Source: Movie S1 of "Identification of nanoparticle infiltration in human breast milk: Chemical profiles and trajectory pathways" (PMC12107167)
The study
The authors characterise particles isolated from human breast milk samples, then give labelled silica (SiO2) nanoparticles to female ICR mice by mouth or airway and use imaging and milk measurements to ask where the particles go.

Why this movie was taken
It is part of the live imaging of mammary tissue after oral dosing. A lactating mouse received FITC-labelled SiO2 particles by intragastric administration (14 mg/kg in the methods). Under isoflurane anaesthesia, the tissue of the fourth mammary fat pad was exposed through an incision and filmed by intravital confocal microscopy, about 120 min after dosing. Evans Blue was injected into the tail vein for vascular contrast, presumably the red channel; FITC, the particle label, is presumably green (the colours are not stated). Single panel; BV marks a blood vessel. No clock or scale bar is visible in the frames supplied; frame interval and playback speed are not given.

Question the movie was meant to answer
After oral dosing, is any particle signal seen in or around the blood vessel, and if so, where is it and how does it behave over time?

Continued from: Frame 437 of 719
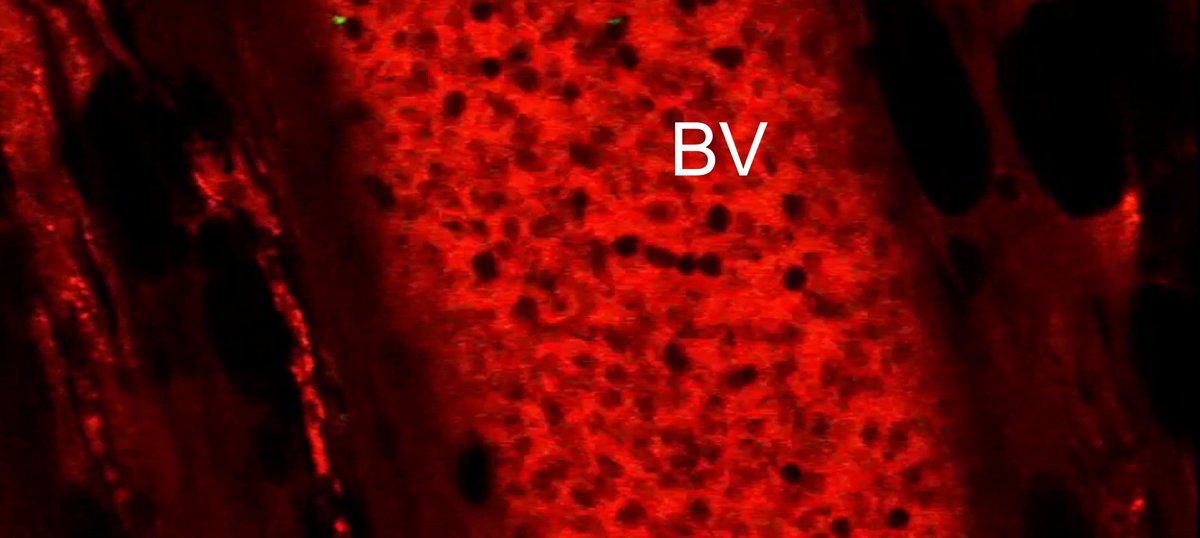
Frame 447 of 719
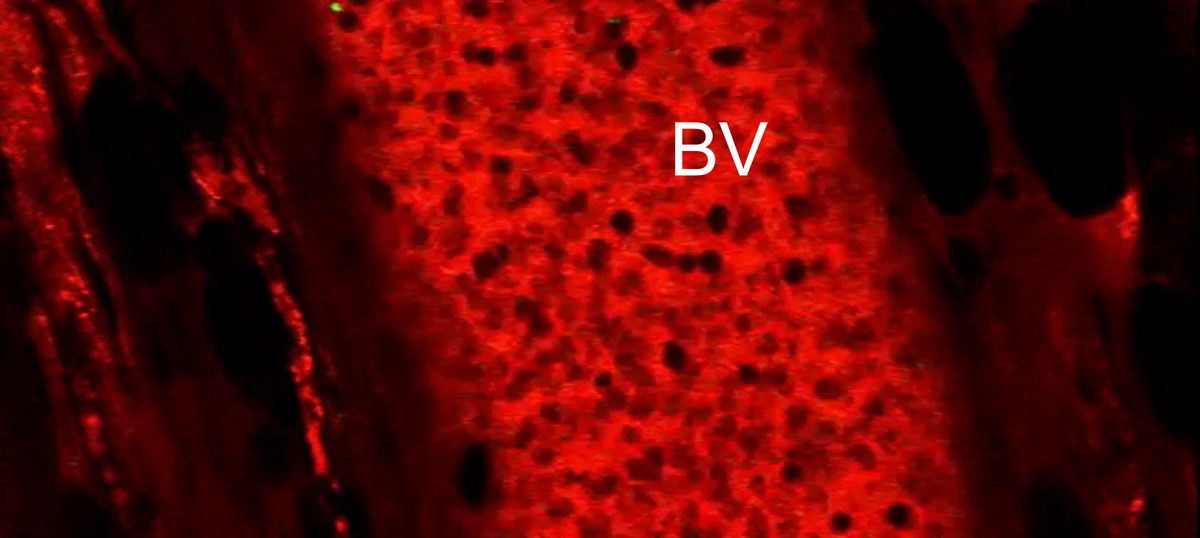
The row of four I described at frame 437 was a passing encounter: its newest member, probably the FITC-negative glider, has already moved on. It slides steadily about one cell diameter toward the upper end, opening a clear gap, while the other three cells of the row hold their places. That weakens my suggestion that contact between cells gathers leukocytes here. The glider's bonds to the wall and to its neighbours were probably too weak to resist plasma drag, whereas the three that stay are held more firmly.

The presumed FITC carrier creeps only about a quarter of a diameter along the vessel edge. Its spot gains slightly more, swinging back from the wall side toward the carrier's front. This partial reversal argues against the continuous rotation that the earlier swing left open, and fits rocking, or material shifting on or in the cell. The stationary upper fleck persists, and neither dye clearly leaves the vessel.

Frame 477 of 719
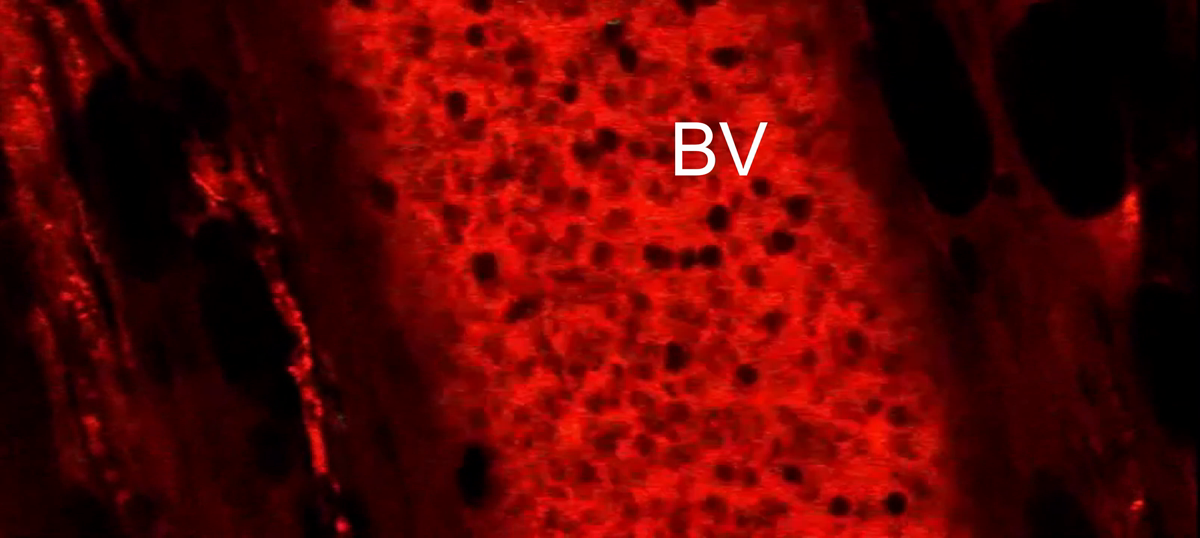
The presumed FITC carrier keeps creeping along the vessel edge and passes out of view at the upper end, about halfway through the interval. Its spot remains on or beside it until both reach the field boundary, so the lost signal is best explained by transport out of view, not particle release or passage through the wall. The cell's later fate is unknown.

FITC-negative cells still show graded adhesion. The glider covers about three diameters toward the upper end, a cell beside the row of three just over one, and a pair low in the lumen about half, while the row itself and the cell below the BV label hold. The glider and the cell beside the row both speed up in the second half. The blood itself moves about a fifth farther per image then, so a modest rise in plasma drag probably contributes.

Only faint FITC signal remains. The trapped upper fleck keeps its place and flickers without a trend, and neither dye clearly leaves the vessel.

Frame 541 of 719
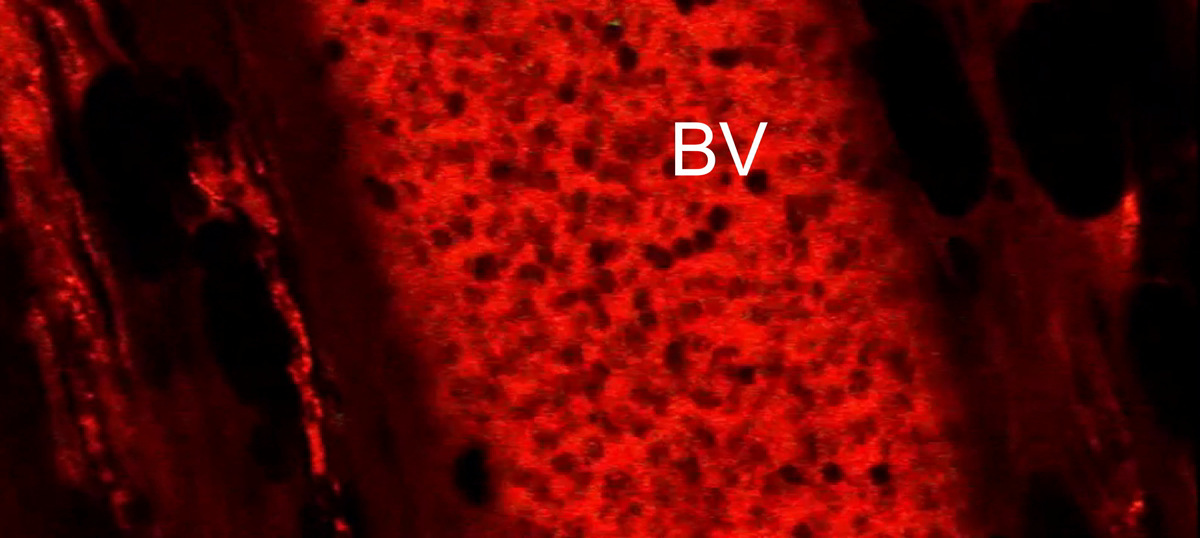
Adhesion keeps breaking and re-forming cell by cell, with no FITC needed. The row of three now swings around its outermost, anchored cell: the middle member shifts under half a diameter and the leader nearly one, until the row meets the fixed cell below the BV label. That pivot fits cells that stay in contact, perhaps stuck together, under drag. The FITC-negative cell that was beside the row hops over a diameter early, then slows to a creep near that same fixed cell. The low pair glides just over one diameter at an even pace, so a general flow surge does not explain the hop.

Late in the interval one FITC spot crosses most of the field in five successive images, about four cell diameters per image along the vessel axis, somewhat faster than the average blood cell. It brushes past a held cell without pausing and leaves at the upper end. No dark cell travels with it, so it is probably a loose particle cluster in plasma, and FITC is still arriving after the carrier left. Fainter spots run the same way. The trapped upper fleck persists, and neither dye clearly leaves the vessel.

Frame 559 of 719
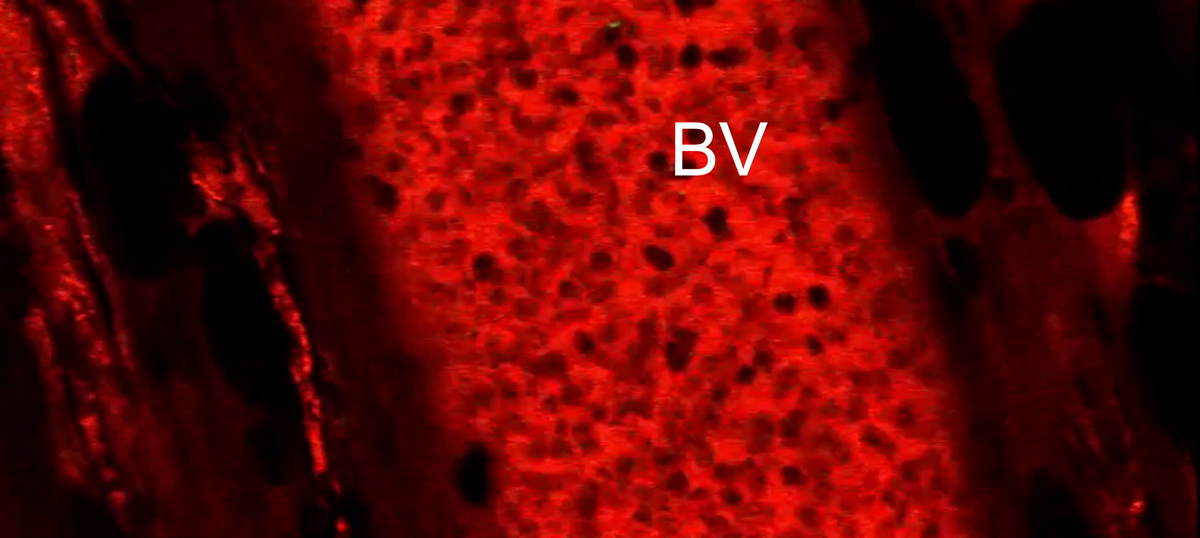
A gap in the recording, not a flow surge, explains the abrupt change in the cells along this vessel. For most of the interval the row beside the BV label holds and the low FITC-negative pair creeps less than a diameter. Then, between one image and the next, the row's two middle cells and the cell beside the label are gone, the low pair is no longer in its place, and a pair lies about six diameters nearer the upper end. At that single step the streaming blood cells, which otherwise can be followed from image to image, no longer match; in the very next image they match again at their usual speed. Time is therefore probably missing, and how long cannot be read.

Across the gap, both end cells of the row, the large dark body at the vessel edge and many wall cells keep their places, so they are firmly held over more time than the frames show. The middle cells were held more weakly and probably slid on unseen. The new pair could be the low pair, but its identity and speed are unknown.

The FITC-positive upper fleck also stays trapped through the change, and neither dye clearly leaves the vessel.

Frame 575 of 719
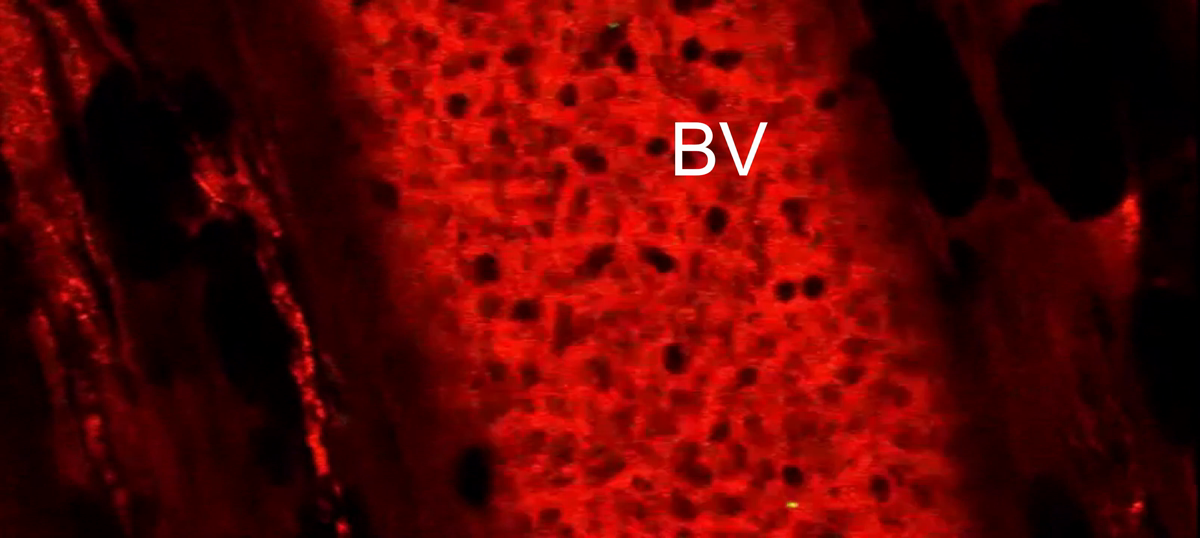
More FITC-positive material is arriving with the blood after the presumed carrier left, so signal in this vessel is not limited to one cluster. A compact spot enters at the lower edge late in the interval and moves just over one cell diameter toward the upper end, while most wall-held cells keep their places. That is far faster than the first carrier's usual creep, so the material is probably less firmly held, though uneven playback and only two sightings make its pace uncertain. It now lies just behind a dark cell that was already fixed there, so that cell did not carry it in. Whether it rides another cell or will be caught is open.

Several FITC-negative cells become visible early and most then stay, consistent with continuing adhesion or a small focal shift. One member of the upper close pair slides slightly toward its partner. The upper FITC fleck remains trapped, and neither dye clearly leaves the vessel.

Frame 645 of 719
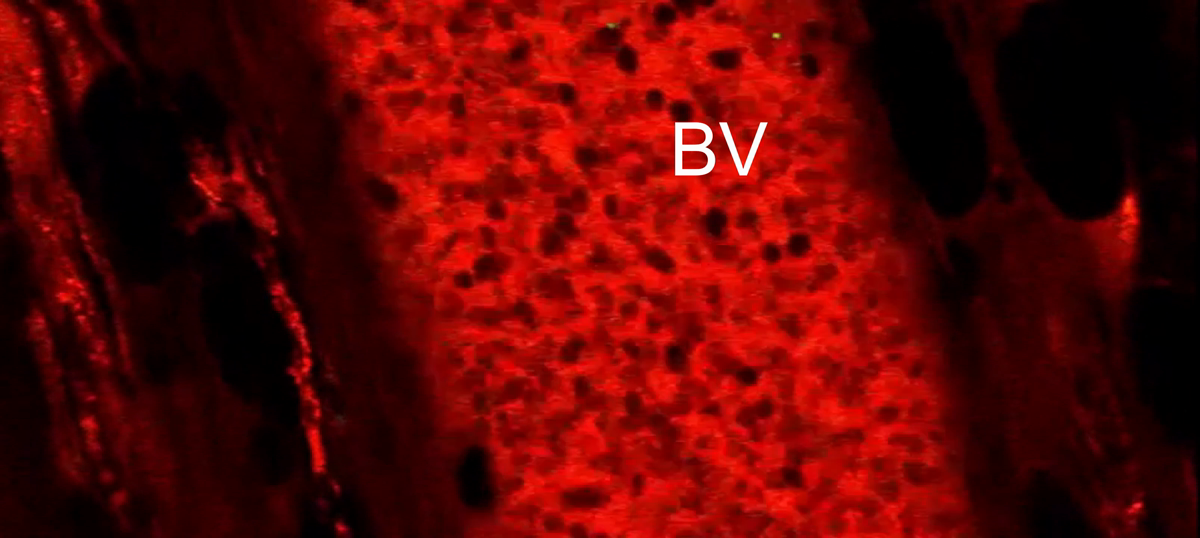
FITC-positive material keeps passing through this mammary vessel in separate arrivals, and the newer material is held far less firmly than the first cluster. The spot that entered earlier was not caught by the fixed cell: it moves past it, starting at about one cell diameter per image and reaching more than three, which is the speed of the blood around it. After passing the BV label, a spot that is probably the same one reaches the upper end. This speeding up, while blood speed stays level overall, fits material that first drags or tethers at the wall and then comes free.

A second spot then enters nearer the opposite vessel edge, too far back to be the same one, and crosses nearly the whole field in just under two-thirds of the interval. It mostly moves at about half to three-quarters of blood speed, and still lies in the lumen. Slow plasma near the wall, or brief tethering, fits that pace.

Neither spot has a clear dark cell moving with it, so loose clusters fit best; a carrier outside the focal plane remains possible.

The close FITC-negative pair creeps together less than two diameters the same way while the cell below the BV label holds, so adhesion still varies among cells. The upper FITC fleck stays trapped, and neither dye clearly leaves the vessel.

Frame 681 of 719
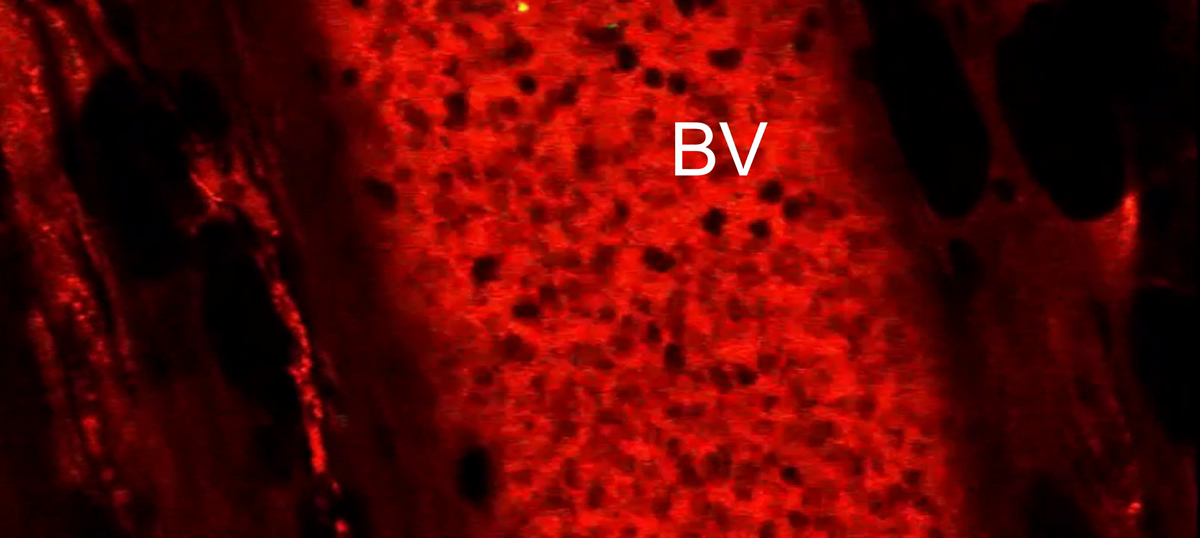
A third separate arrival shows that FITC-positive material is still circulating through this vessel, and this one is carried by plasma with little or no lasting adhesion. After the previous spot leaves, a bright spot enters at the lower edge and crosses nearly the whole field toward the upper end, about 21 cell diameters, without stopping at the held cells it passes. No dark cell stays beside it, so a loose cluster fits best, though a carrier outside the focal plane remains possible.

It starts at about two-thirds of the speed of the surrounding blood, slows briefly, then matches that speed over the last part of its path. Blood speed shows no sustained rise over the interval, so the spot probably drifted from slow plasma near the wall into faster plasma, or broke brief contacts. One member of the close FITC-negative pair disappears from its place mid-interval, and its partner then creeps slightly faster; with flow unchanged, its own bonds probably gave way.

The cell below the BV label and several others hold, ruling out drift. The upper FITC fleck stays trapped, and neither dye clearly leaves the vessel.

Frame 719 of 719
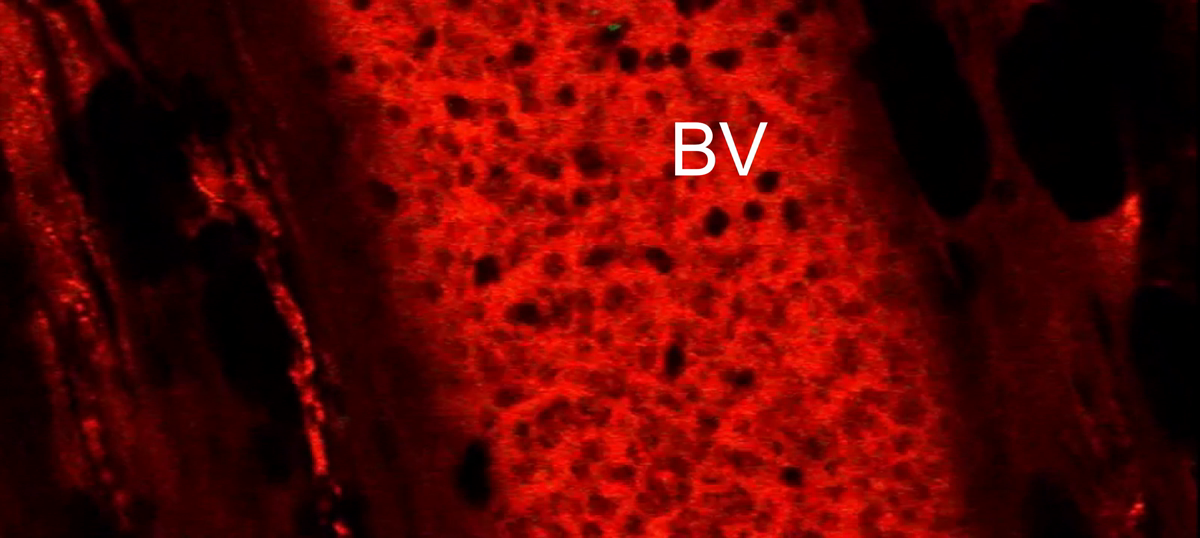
The last FITC-positive material is carried on by the blood: the bright spot at the upper end leaves view within the first sixth of the interval, and no other bright spot follows. Arrivals are therefore intermittent, as expected if only sparse particle clusters circulate.

Weakly bound FITC-negative cells keep yielding to plasma drag. Two neighbours near the upper end creep together by about one diameter until they line up between two cells that hold their places. Below the BV label, one cell slides just under a diameter past a fixed neighbour. Several cells farther down stay put, so tissue drift does not explain these movements.

The upper FITC fleck remains trapped to the end, probably adhering to endothelium or a held cell. Overall, presumed particle signal in this vessel travels with plasma, creeps along the wall with a probable carrier cell, or stays lodged. The movie shows no clear passage into mammary tissue, and Evans Blue shows no obvious new leakage.

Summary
Blood streams through this mammary vessel toward the upper end, moving roughly three cell diameters per new image from first to last, beside a slower population of cells held at or near its wall. Evans Blue-labelled plasma outlines both as dark bodies. At frame 1, about two hours after dosing, one presumed FITC-particle cluster lies in the lumen. By frame 57 it probably rides on a dark cell, which creeps downstream at usually 3–10% of blood speed, hops and slows by frame 373, then leaves view by frame 477. FITC-negative cells also slide, pause and detach, while about fifteen stay in place from first frame to last, so drift explains neither behaviour. Weak, changing adhesion under plasma drag fits best. Near frame 555 time is probably missing from the recording. Other FITC spots, mostly fainter at first, cross the lumen at or somewhat below blood speed throughout, without visible carriers. One small upper fleck stays lodged throughout. Evans Blue remains mostly in the lumen. Without a frame interval, only relative speeds are known.

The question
Partly. Sparse, particle-like signal is clearly seen inside the vessel, and it behaves in three ways. One cluster creeps along the wall with a probable carrier cell (frames 31–461). Other spots pass with the plasma (for example 11–21, 87–107, 201–217, 307–333, 521–533 and three between 571 and 681). Flecks lodge: the uppermost stays from 1 to 719, while another holds from about 21 to 113 and then lets go. A faint fleck outside the vessel is there from the start and neither moves nor grows, so no passage across the wall is seen. The movie cannot show that signal is intact SiO2 rather than released FITC or autofluorescence, how it crossed the gut, or whether it reaches milk; no undosed control is shown.

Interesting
1. The first cluster stays mainly at the leading, downstream side of a dark cell (frames 57–461). A leukocyte may have bound or engulfed particles; moderately sure of the pairing, unsure of cell type. Label leukocytes and platelets (Ly6G, CX3CR1, CD41) and use electron microscopy to separate surface binding from uptake.

2. FITC-negative cells hold, slide or detach beside one another, always downstream, and about fifteen dark bodies never move. This could be leukocyte adhesion caused by surgery, lactation or dosing, though some fixed bodies may be endothelial nuclei. Confident of the differences, unsure of the cause. Compare undosed and non-lactating mice, label nuclei and endothelium, and block selectins or integrins.

3. Three states of FITC signal coexist from early on: loose in plasma at about blood speed, slow with a cell, and lodged. One fleck changes from lodged to moving, and a late spot speeds up from under half blood speed to the full value, so the states probably interchange. Confident of the relative speeds, unsure that every spot is particles. Timed, fast volumetric imaging with endothelial and leukocyte labels, plus FITC-only controls, would test it.

